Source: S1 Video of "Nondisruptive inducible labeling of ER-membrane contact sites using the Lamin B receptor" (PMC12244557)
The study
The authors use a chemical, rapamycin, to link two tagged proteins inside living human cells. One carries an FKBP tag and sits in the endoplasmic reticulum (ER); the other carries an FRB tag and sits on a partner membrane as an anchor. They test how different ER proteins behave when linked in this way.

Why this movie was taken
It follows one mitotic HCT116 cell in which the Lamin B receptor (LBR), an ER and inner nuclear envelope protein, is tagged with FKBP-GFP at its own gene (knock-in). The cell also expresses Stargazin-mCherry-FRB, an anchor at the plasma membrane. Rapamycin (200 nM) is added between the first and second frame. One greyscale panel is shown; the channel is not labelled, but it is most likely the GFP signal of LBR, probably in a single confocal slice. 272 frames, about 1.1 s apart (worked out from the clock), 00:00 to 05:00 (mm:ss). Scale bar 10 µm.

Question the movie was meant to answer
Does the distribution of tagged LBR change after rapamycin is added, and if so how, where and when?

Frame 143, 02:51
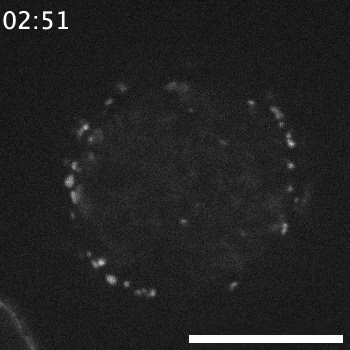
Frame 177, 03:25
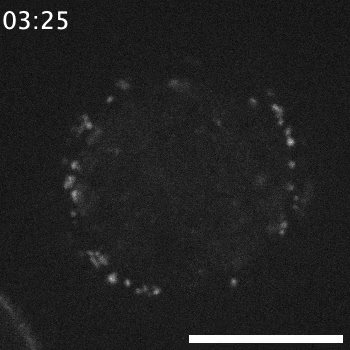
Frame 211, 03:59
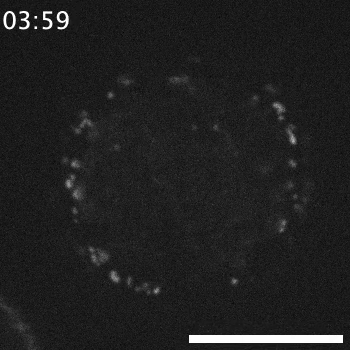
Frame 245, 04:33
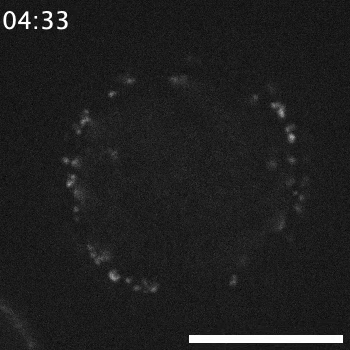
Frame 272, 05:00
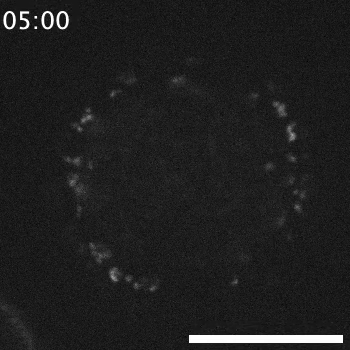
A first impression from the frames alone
Captured LBR patches open into rings, chains and crescents with dim centres. Seen: the lower left patch goes from two compact bright spots (about 02:48) to a broader cluster (03:11-03:25), a ring with a dark centre (clear at 04:13) and then an open chain. Its neighbour becomes crescent-shaped from about 04:05. The bottom left patch briefly looked ring-like near 01:54-02:17. Inference: recurrence at several sites suggests an organised contact, such as LBR at the rim of a contact, a perforated ER sheet, ER wrapped around a surface fold, or several tiny contacts moving as a group. The change comes after most capture, so it could be slow membrane remodelling caused by tethering. Tilt through the slice could mimic it.

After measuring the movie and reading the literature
Captured membrane-contact patches open into spot groups
In one dividing cell, four of nine bright patches examined, where a drug had pulled an ER protein to the cell surface, opened over minutes into loops, crescents or groups of spots, but a single image plane cannot tell real reshaping from a patch turning into view.

When rapamycin links ER-resident LBR to the cell surface, the ER signal drains into bright patches at the rim of this mitotic cell. Four of the nine patches I examined in this one cell later open visibly; one is ambiguous and four stay compact. No z-stack, anchor channel or untethered comparison at this resolution exists, so whether the membrane really reshapes, and whether tethering causes it, is untested.

What is seen is real structure. Isolated spots are about 280 nm across, so micrometre-scale patches can show detail. Patch A carries a dim hole enclosed on all sides at frames 181-265 in separate odd and even frames, apart from one half at frame 205. One side of that loop is a neighbouring spot that was already separate. Patch B is filled until about frame 235, then a crescent; it is not a ring. Patch C is a loop of three to four foci near frames 93-113, not quite closed. Its outer foci move from 0.63 to 1.11 µm apart by frame 181 while neighbouring gaps stay about steady. A patch at upper left becomes a branched chain.

My preferred account is that these are groups of small contacts which drift slowly and turn through the one imaged slice. The rim moves up by 0.6-0.9 µm and isolated spots broaden with time. C's local spread is hard to explain by tilt alone, though foci entering the slice could mimic it.

Several results count against an organised ring. Only one of three patches tested has a closed hole, and randomly placed groups of six spots pass the same test in 11% of simulations. A's loss of half its signal is uninformative, because three compact spots lose 36-45%. B's overall size hardly changes.

The paper says cluster number, size and brightness stay essentially constant and puts appearances down to movement through the plane. Its plots stop at 200 s, before the long-lived hole and the crescent, though some individual clusters are plotted growing. I found no mention of rings in the passages read; two reviewer files remain unread. None of five other movies shows a clear ring, but they are too coarse, too sparse or lack patches.

The nearest known result is E-Syt1 forming 230-280 nm ring contacts during calcium refilling. What is left is larger, irregular opening in one mitotic cell: at most a new case of a known kind. A fast z-stack with the anchor channel would decide.

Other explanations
1. Genuine in-plane remodelling (perforation, rim enrichment, local expansion), about 30%. For: B goes from filled to crescent with flat signal at f221-253; C spreads locally. Against: 2 of 9 patches carry the case; B's overall size hardly changes; a turning patch could look the same. That tethering causes it is untested.
2. Pure rotation or axial drift of unchanged patches: included in the best explanation (about 20 of its 60 points). For: rim drift, spot broadening, hazy off-plane patches. Against: C's local spread with steady neighbours.
3. Blur, noise, compression or deconvolution artefact, about 4%. Against: shapes are in raw averages and in independent odd and even frames; filled blurred discs give no central dip. Mild defocus is possible but neighbouring spots do not become rings.
4. ER around a membrane fold, bleb or filopodium base, about 6%. Similar cells carry filopodia; no anchor channel is given for this cell, so untested.

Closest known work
Nearest: PMC6408583 (opened in passages), E-Syt1 rearranges punctate ER-plasma membrane contacts into rings. Same: puncta become rings over time. Different: interphase HEK293 cells, TIRF-SIM, overexpressed E-Syt1 and calcium refilling, 230-280 nm rings. Left as new: 4 of 9 irregular 0.5-1.2 µm patches opening in one mitotic cell after LBR capture, only one with a closed hole.
PMC13523554 (opened in passages): induced contacts stay largely stable with minimal lateral expansion; this speaks against remodelling.
PMC6314542 (abstract only): nanoholes in ER sheets, below this resolution.
PMC9066052 (abstract only): chromosomes ensheathed by endomembranes; the opening shown says nothing of contact shape.
PMC12244557 (source, read in part): same movie; no ring described in the passages read.

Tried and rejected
Closed ring at B: rejected (at most 62% of rays). Closed ring at C about f93-117: not met (81-88%); only one half-set at f213 reaches 100%, the other 88%. Uniform stretching of the surface: not supported, neighbouring gaps do not widen. A's signal loss as evidence of leaving the slice: withdrawn, since three compact spots lose 36-45%. Sudden lateral jump as cause of B's crescent: shifts at f233-249 stay below 0.5 px, with one 0.95 px step near f217; axial jumps cannot be measured. Gaussian-number fits did not settle how many foci B contains, and even four fit poorly at f265 (2616 for 323 pixels). Two crops missed patches and were redone; one deconvolution call failed and was rerun.

